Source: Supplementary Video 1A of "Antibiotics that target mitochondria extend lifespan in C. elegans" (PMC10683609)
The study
The authors give adult C. elegans compounds that act on mitochondria or metabolism (doxycycline, azithromycin, DPI, vitamin C) and follow survival, lipofuscin autofluorescence, ATP content, body movement and pharyngeal pumping.

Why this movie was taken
It belongs to a set of three (1A-1C) for the doxycycline experiment, which used vehicle control, 13 µM and 130 µM. The file does not say which condition this is; 1A is probably the control, but that is unsure. Wild-type N2 worms were moved as young adults to solid NGM plates with FUdR (25 µM, stops eggs hatching) and heat-killed E. coli OP50, and filmed after about two weeks (14 days in the results, 13 in the methods). Single transmitted-light view on an EVOS imaging system; no fluorescent marker, and the yellow-brown colour reports nothing specific. A scale bar is at lower left, its label hard to read. Frame interval not given; no clock.

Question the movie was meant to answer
How do the pharynx and body of a worm of this age and treatment move?

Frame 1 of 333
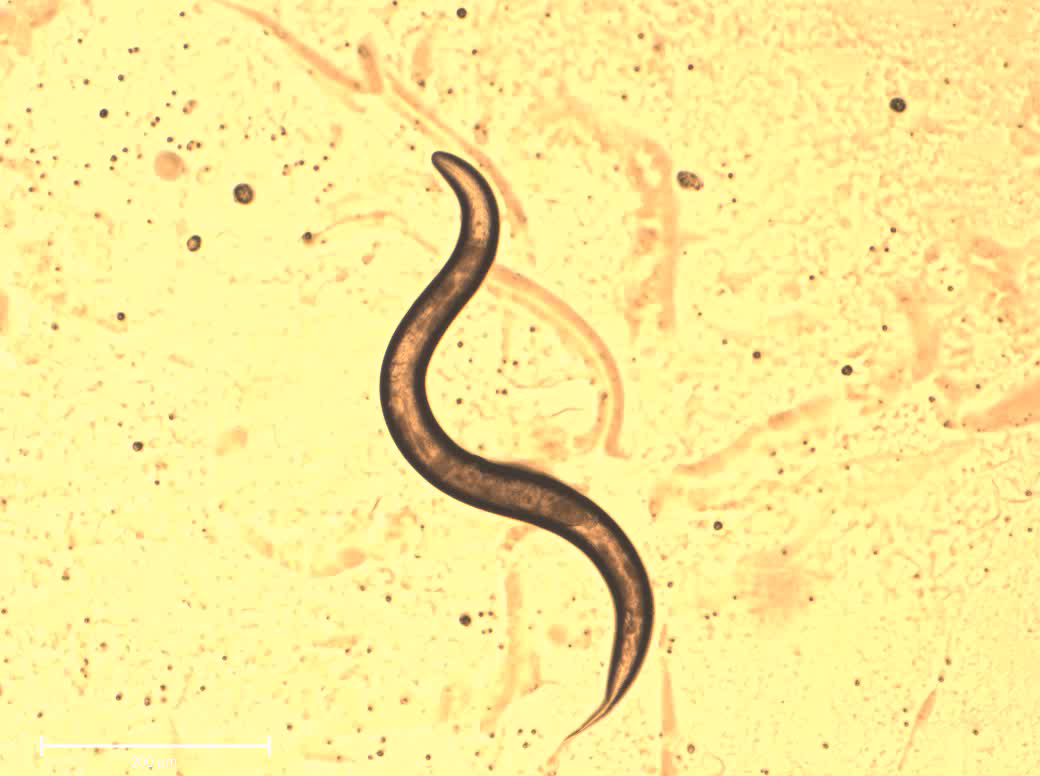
This is an old adult *C. elegans*, and the movie asks how well two of its muscle systems still work. In the head, the pharynx is a muscular tube that contracts to draw in bacteria, and the grinder in its rear bulb crushes them before they pass to the intestine. Along the body, dorsal and ventral wall muscles pull against a pressurised, cuticle-bound interior. Cholinergic motor neurons excite one side while GABA neurons relax the other, and the resulting bends travel along the body to drive crawling. In other ageing studies both behaviours decline, partly through muscle deterioration and, earlier, weakened motor neuron function. Heat-killed food limits bacterial metabolism and infection as influences, and FUdR keeps progeny from confusing the picture.

Here the worm holds a smooth S-shaped posture from blunt head to whip-like tail, with bends alternating sides, so its opposing muscles and body pressure still support the normal crawling shape. The body is full and unkinked, and the granular, darker mid-body probably reflects intestine and gonad overlapping. The pharynx lies within the paler head, but its bulbs are not clearly resolved. One frame cannot show whether the worm is crawling, paused or pumping, and the treatment remains uncertain.

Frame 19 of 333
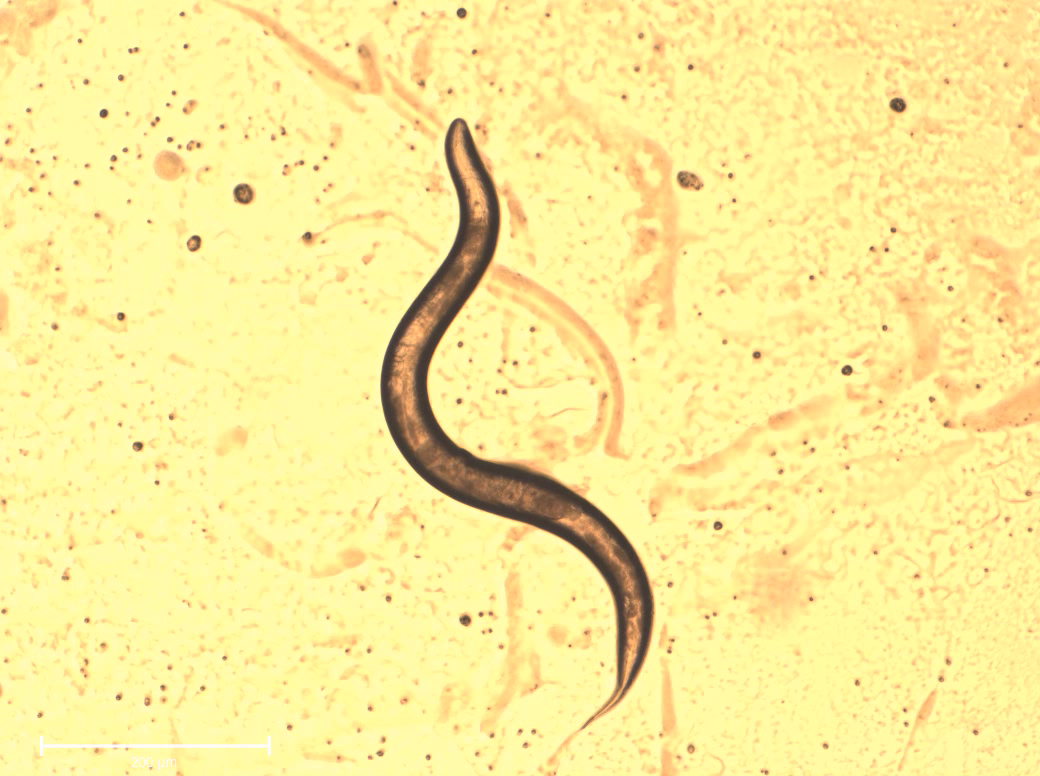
The worm is crawling forward from the start, and on top of this its head swings. The neck bend opens progressively and the nose swings around and forward. Dorsal and ventral muscles of the head and neck are probably changing their balance, with tension easing on the inner side of the bend as the opposite side shortens. Head and neck motor neurons control this region more finely than the trunk, so the head can steer and search while the body follows.

Behind the neck, the large bends keep nearly the same shape and place on the agar, but the tissue in them does not stay still. The pale-to-dark boundary behind the head, probably near where pharynx meets intestine, the mid-body and the tail base all slide forward by about 2% of body length. The trunk is therefore already producing thrust along its whole length, though no full body wave has passed. Without a frame interval, this pace cannot be called normal or declining. Pumping cannot be judged because the grinder is not resolved.

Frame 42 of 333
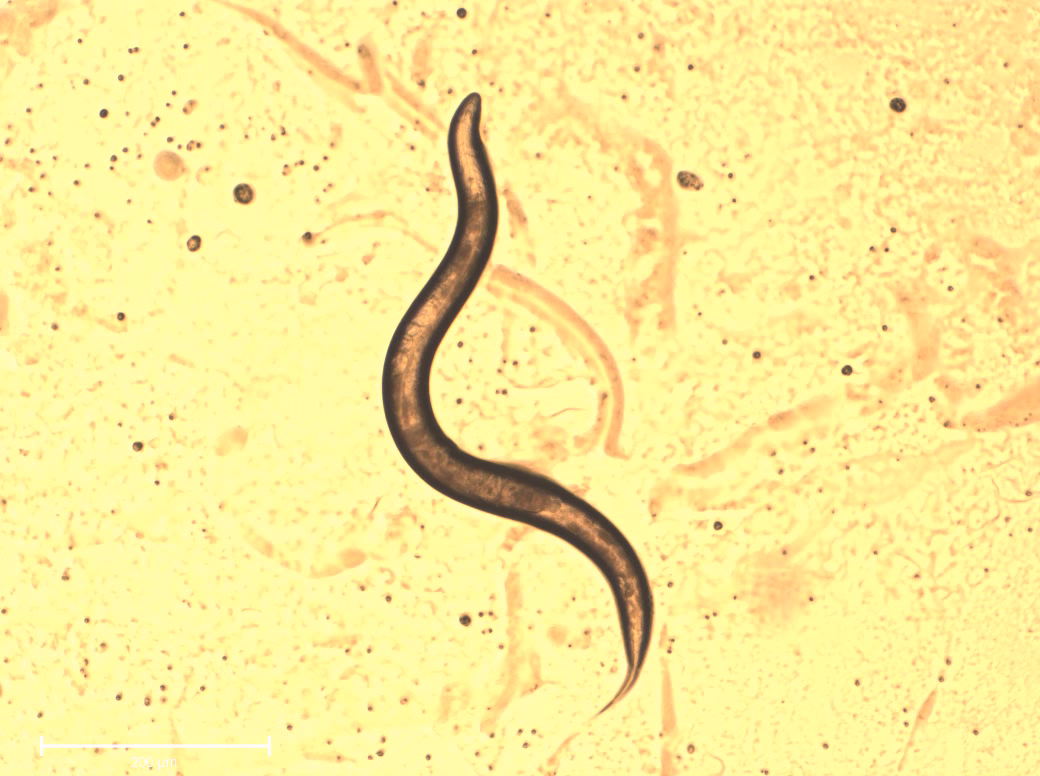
The worm keeps crawling forward, steadily and along its own curve. The nose, the pale-to-dark boundary behind the pharynx and the dark patch in the mid-body all advance, and the tail is drawn after them, by about 2.5% of body length. The bends stay almost fixed on the agar while the tissue slides through them, so relative to the body they are travelling tailward. Each body segment must be changing its dorsal-ventral muscle balance as it enters and leaves a bend, with little slip.

The nose also tips progressively to the opposite side, starting a new shallow bend that the body may follow. In other studies, B-type motor neurons couple bending in front of them to bending behind (PMC8560089), which probably coordinates this movement. Neuromuscular coupling therefore works along the body, although the advance is only a small fraction of body length and the true speed is unknown. Pumping remains unresolved.

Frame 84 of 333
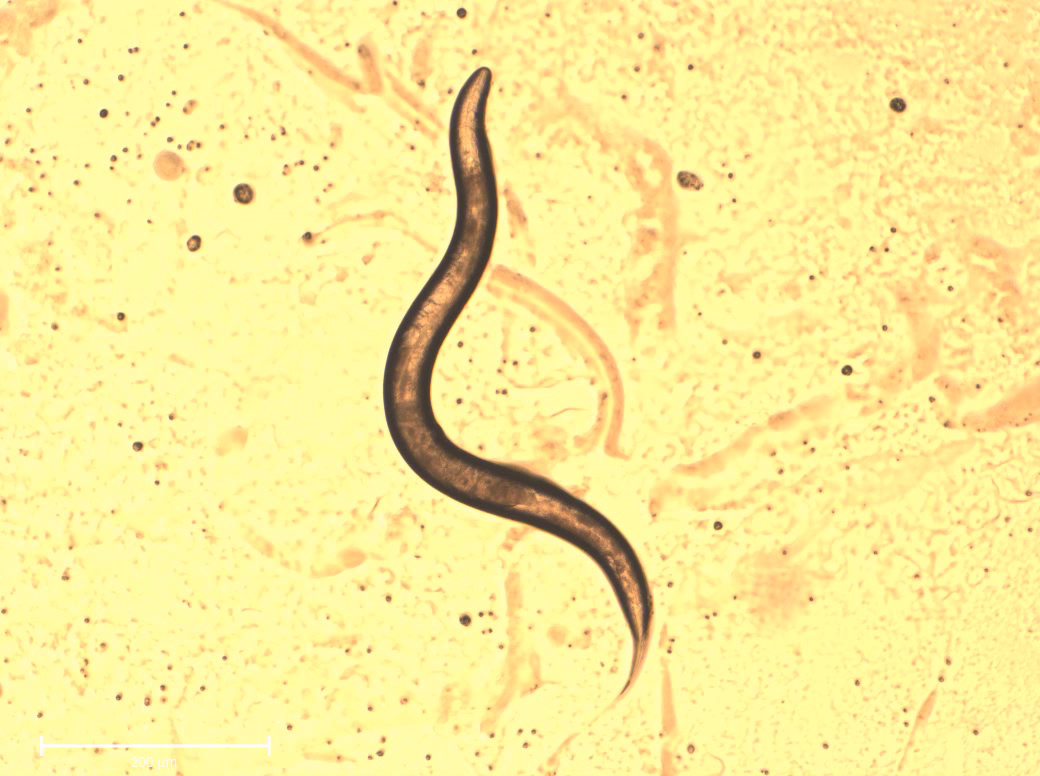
The worm keeps crawling forward without a visible pause or reversal, so its forward motor program is being sustained. The nose, the boundary behind the pharynx and the dark mid-body patch advance by similar small amounts, a few percent of body length, and the tail slides forward along the same track. This matching progress shows that thrust is moving the whole animal, rather than the head simply stretching out.

The shallow head bend begun earlier persists and now lies slightly farther back along the body, as expected if neck muscles are taking over the contraction pattern from the head. Behind it, the larger bends remain nearly fixed on the agar as tissue passes through them. The bending wave is therefore travelling, though still far from a complete cycle. Such smooth, slow progress could reflect ageing, low arousal or simply a short filming interval. The grinder remains unresolved, so pumping cannot be assessed.

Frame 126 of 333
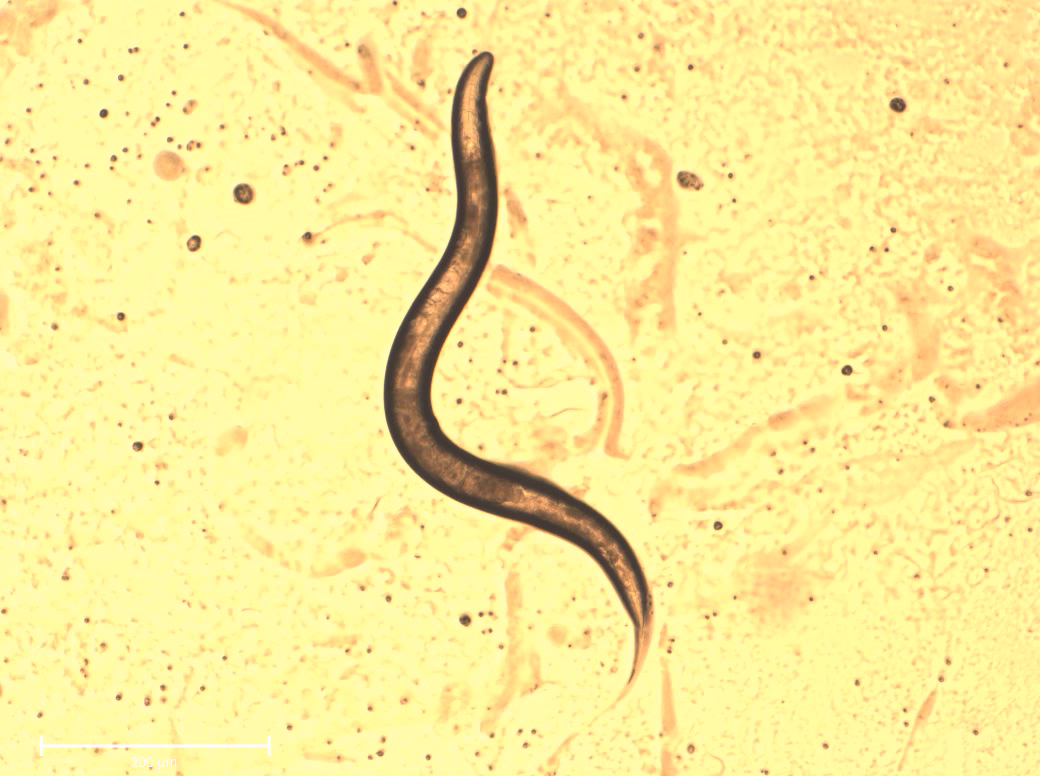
The worm's head is now moving semi-independently of its slow crawl. The shallow head bend first relaxes until head and neck are nearly straight, stays that way for a while, then forms again on the same side, most quickly at the end. Muscles on the inner side of that bend probably lost and then regained their advantage. In other work, head motor neurons such as SMD and RMD drive head bending and exploratory swings, so their activity is a plausible source, though one swing cannot separate steering from foraging.

The trunk keeps its two large bends while the boundary behind the pharynx, the dark mid-body patch and the tail all slip forward by only about 2% of body length. Thrust is therefore low but maintained. This weakens my earlier reading that the head bend was being handed back along the neck: it was undone and remade near the head. Pumping still cannot be judged, because the grinder is unresolved.

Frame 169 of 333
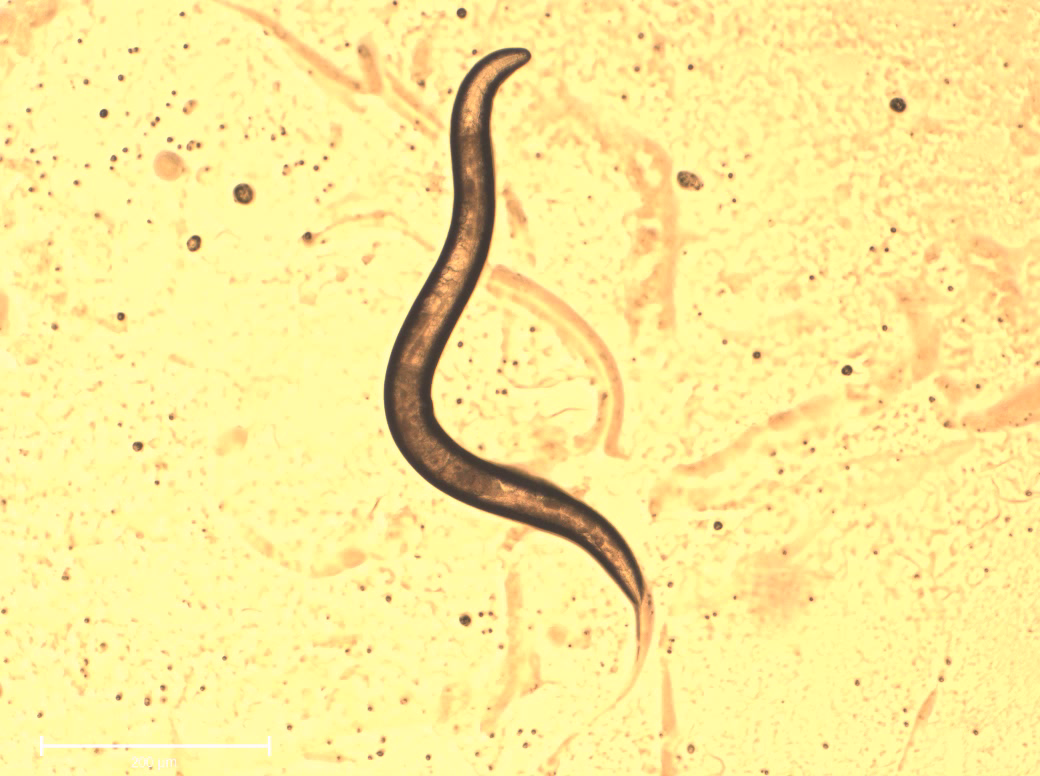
The worm is turning its head deeply to one side while its crawl surges and then fades. The head bend formed just before deepens, quickly at first and then more slowly, until the nose points almost sideways to the neck. Muscles on the inner side of the head are probably shortening while those opposite lengthen. Unlike the earlier bend, this one is held as the head extends around it, so it is more likely steering than a brief foraging swing, and may become the next body bend.

A small bump on the concave side of the mid-body, halfway along the body, is probably the vulva. If so, that side is ventral, the head is bending ventrally, and the neck and front trunk behind it bend dorsally, the alternation expected of an organised crawling wave. The bump, the boundary behind the pharynx, the dark mid-body patch and the tail all move forward by roughly 3% of body length, but unevenly: the advance peaks as the head swings, then falls almost to nothing by the end. Thrust is therefore coordinated along the body but comes in bursts, perhaps linked to the head swing. The grinder is still unresolved, so pumping cannot be judged.

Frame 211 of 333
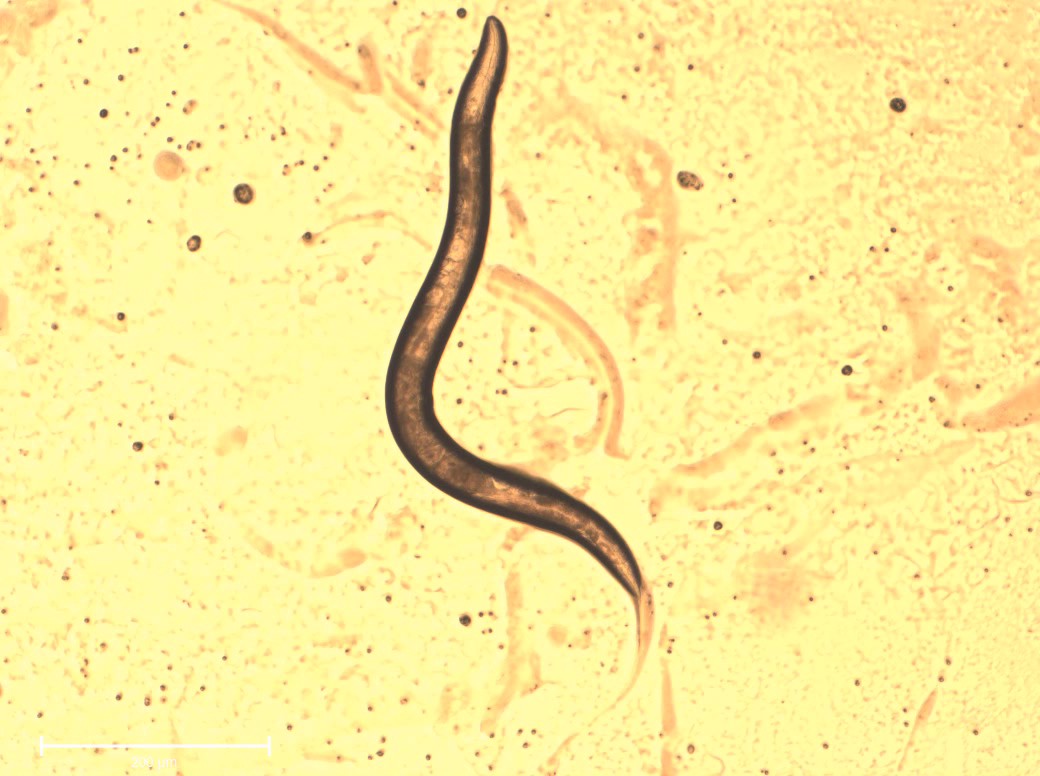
The worm undoes its ventral head turn and begins to bend the other way. The head straightens slowly at first and then faster, until the nose lines up with the neck and its tip leans slightly toward the presumed dorsal side. Ventral head muscles are probably relaxing as dorsal ones shorten. In other work, SMD motor neurons promote head bending, and GABA-releasing RME neurons limit its depth (PMC4854516). The neck's opposite bend also flattens a little. This weakens my reading of the held bend as committed steering: it looks more like one slow side-to-side head swing.

Meanwhile the trunk has a lull. For most of the interval the probable vulva, mid-body patch and tail base barely move while the head slowly unbends. From about frame 200 they slide forward again together, just as the nose swings fastest. The whole advance is under 1% of body length in the trunk, and about 1% at the boundary behind the pharynx, part of which neck straightening could explain. Head motion can therefore continue without propulsion, whether from a brief pause or from weak trunk drive with age, and the trunk's drive has already returned. Pumping still cannot be judged.

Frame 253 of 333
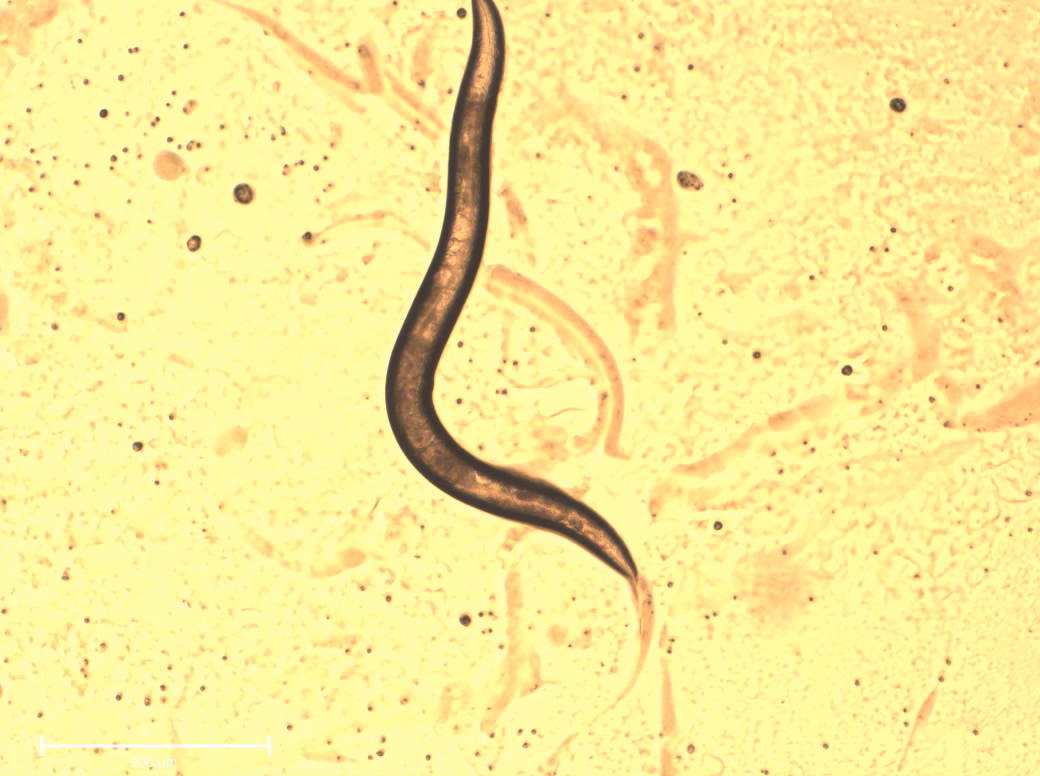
The worm keeps up the slow forward crawl it had just restarted, so the near-stop of its trunk was a lull and not a loss of drive. The boundary behind the pharynx, the mid-body light-dark transition and the tail base all advance by roughly 2–2.5% of body length without visible reversal. The large bends again stay almost fixed on the agar, so trunk muscles are still relaying curvature from segment to segment. B-type motor neurons probably support this thrust, as they are needed for forward crawling in other work (PMC8560089).

The head keeps bending gently toward the presumed dorsal side, completing the switch from the earlier ventral swing. Its nose leaves the field at about frame 235, so the extent of this bend and any foraging at the tip can no longer be judged. Pumping also remains unresolved.

The slender dark tail tip still moves forward with the body, along the edge of a wider pale strip that stays in place. The strip is therefore probably a trace left on the agar where the tail had lain, separate from the tail itself.

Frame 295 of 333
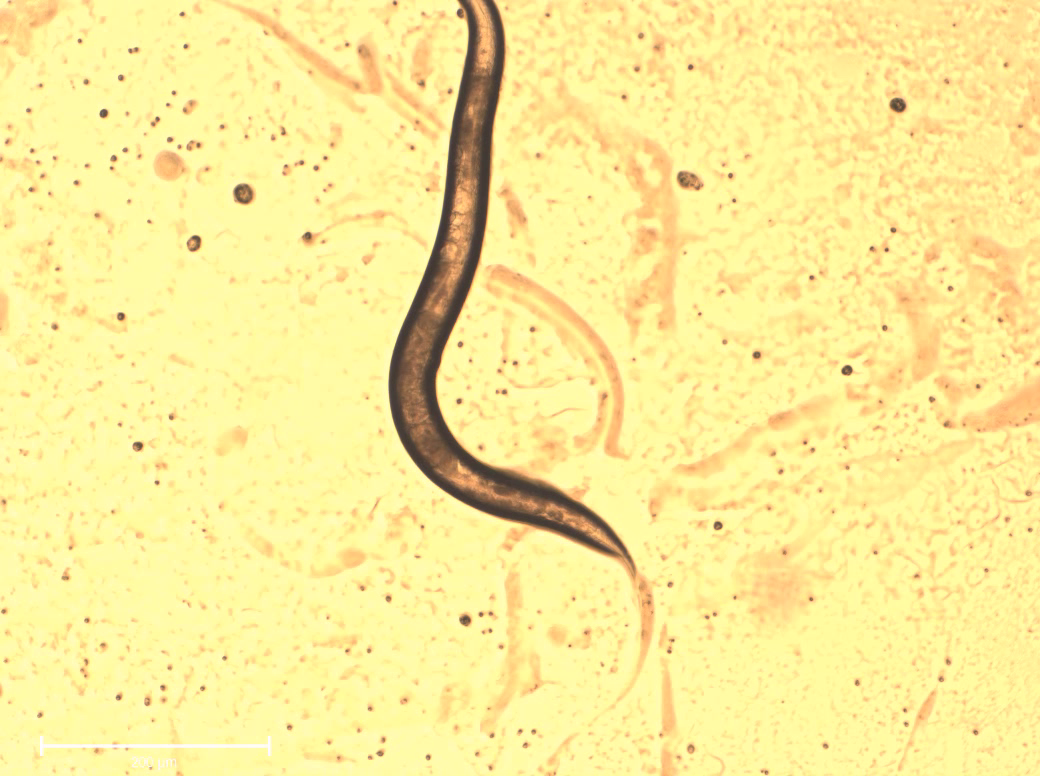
The worm keeps crawling slowly forward, so the thrust that returned after the lull is being sustained. The boundary behind the pharynx, the probable vulva, the mid-body light-dark transition and the tail all advance by about 3% of body length, with no visible reversal. This close match means that front and rear are driven together.

The front bend, concave toward the presumed dorsal side, stays nearly fixed on the agar while the boundary behind the pharynx moves up toward it. Relative to the body, this bend is therefore passing tailward, with dorsal neck muscles probably shortening as tissue enters it. This supports the handover that the earlier head swings left uncertain. The ventral mid-body bend persists and the opposite tail bend is shallower, so the alternating pattern remains intact from neck to tail.

The pale strip behind the tail still does not move with the body, as expected of a trace left on the agar. With the nose out of view and the grinder unresolved, neither foraging nor pumping can be judged.

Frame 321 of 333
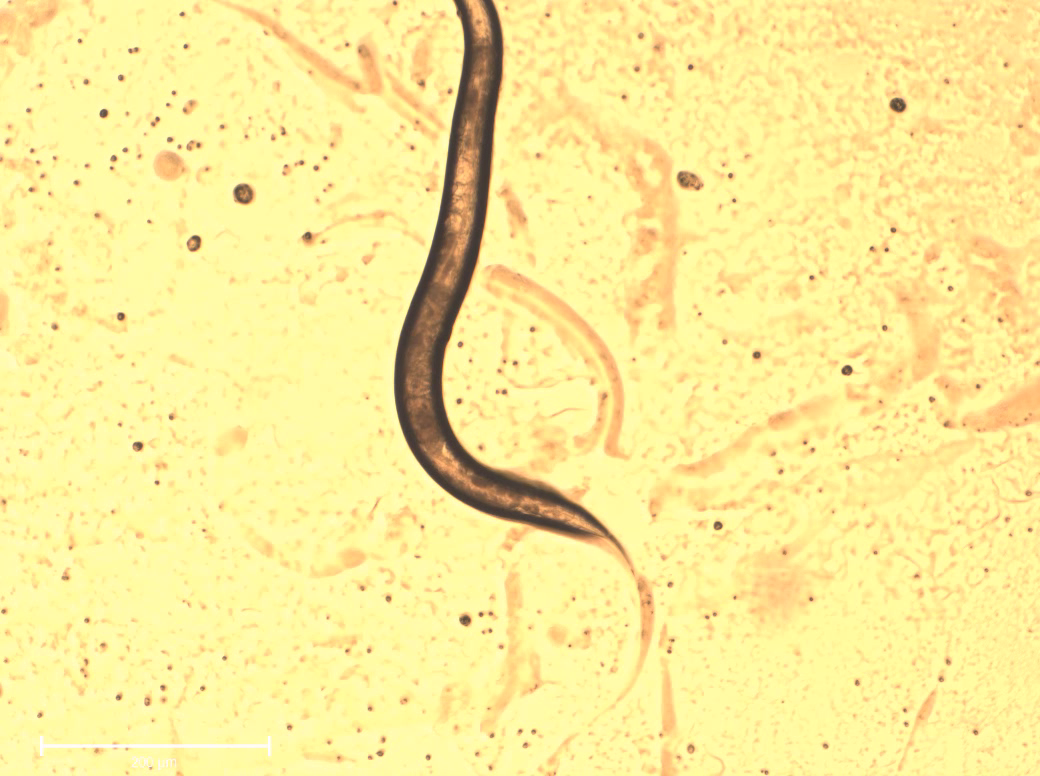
The worm speeds up near the end of the movie: its crawl per frame is now about twice that of the stretch before, close to the pace at the start. The probable vulva, the mid-body light-dark transition, the boundary behind the pharynx and the tail base each advance by roughly 3–3.5% of body length, without visible reversal. The forward drive in this old worm is therefore variable, and its slow stretches were not its limit.

The vulva shows the wave best: it is moving out of the ventral bend toward the straighter stretch ahead, while tissue behind it enters. Ventral muscles beside it are therefore probably relaxing as those farther back shorten, with opposite changes on the dorsal side. The dorsal bend in the neck also passes farther back along the body, nearly reaching the end of the pharynx.

As the tail is pulled forward, a thin dark strand joins it to the stationary strip. It is most likely the slender tail tip, which slides out of the strip as the body advances.

Locomotor coordination thus persists at this age, but the pace cannot be tied to age or treatment here. Pumping remains unanswered because the nose is out of view and the grinder was never resolved.

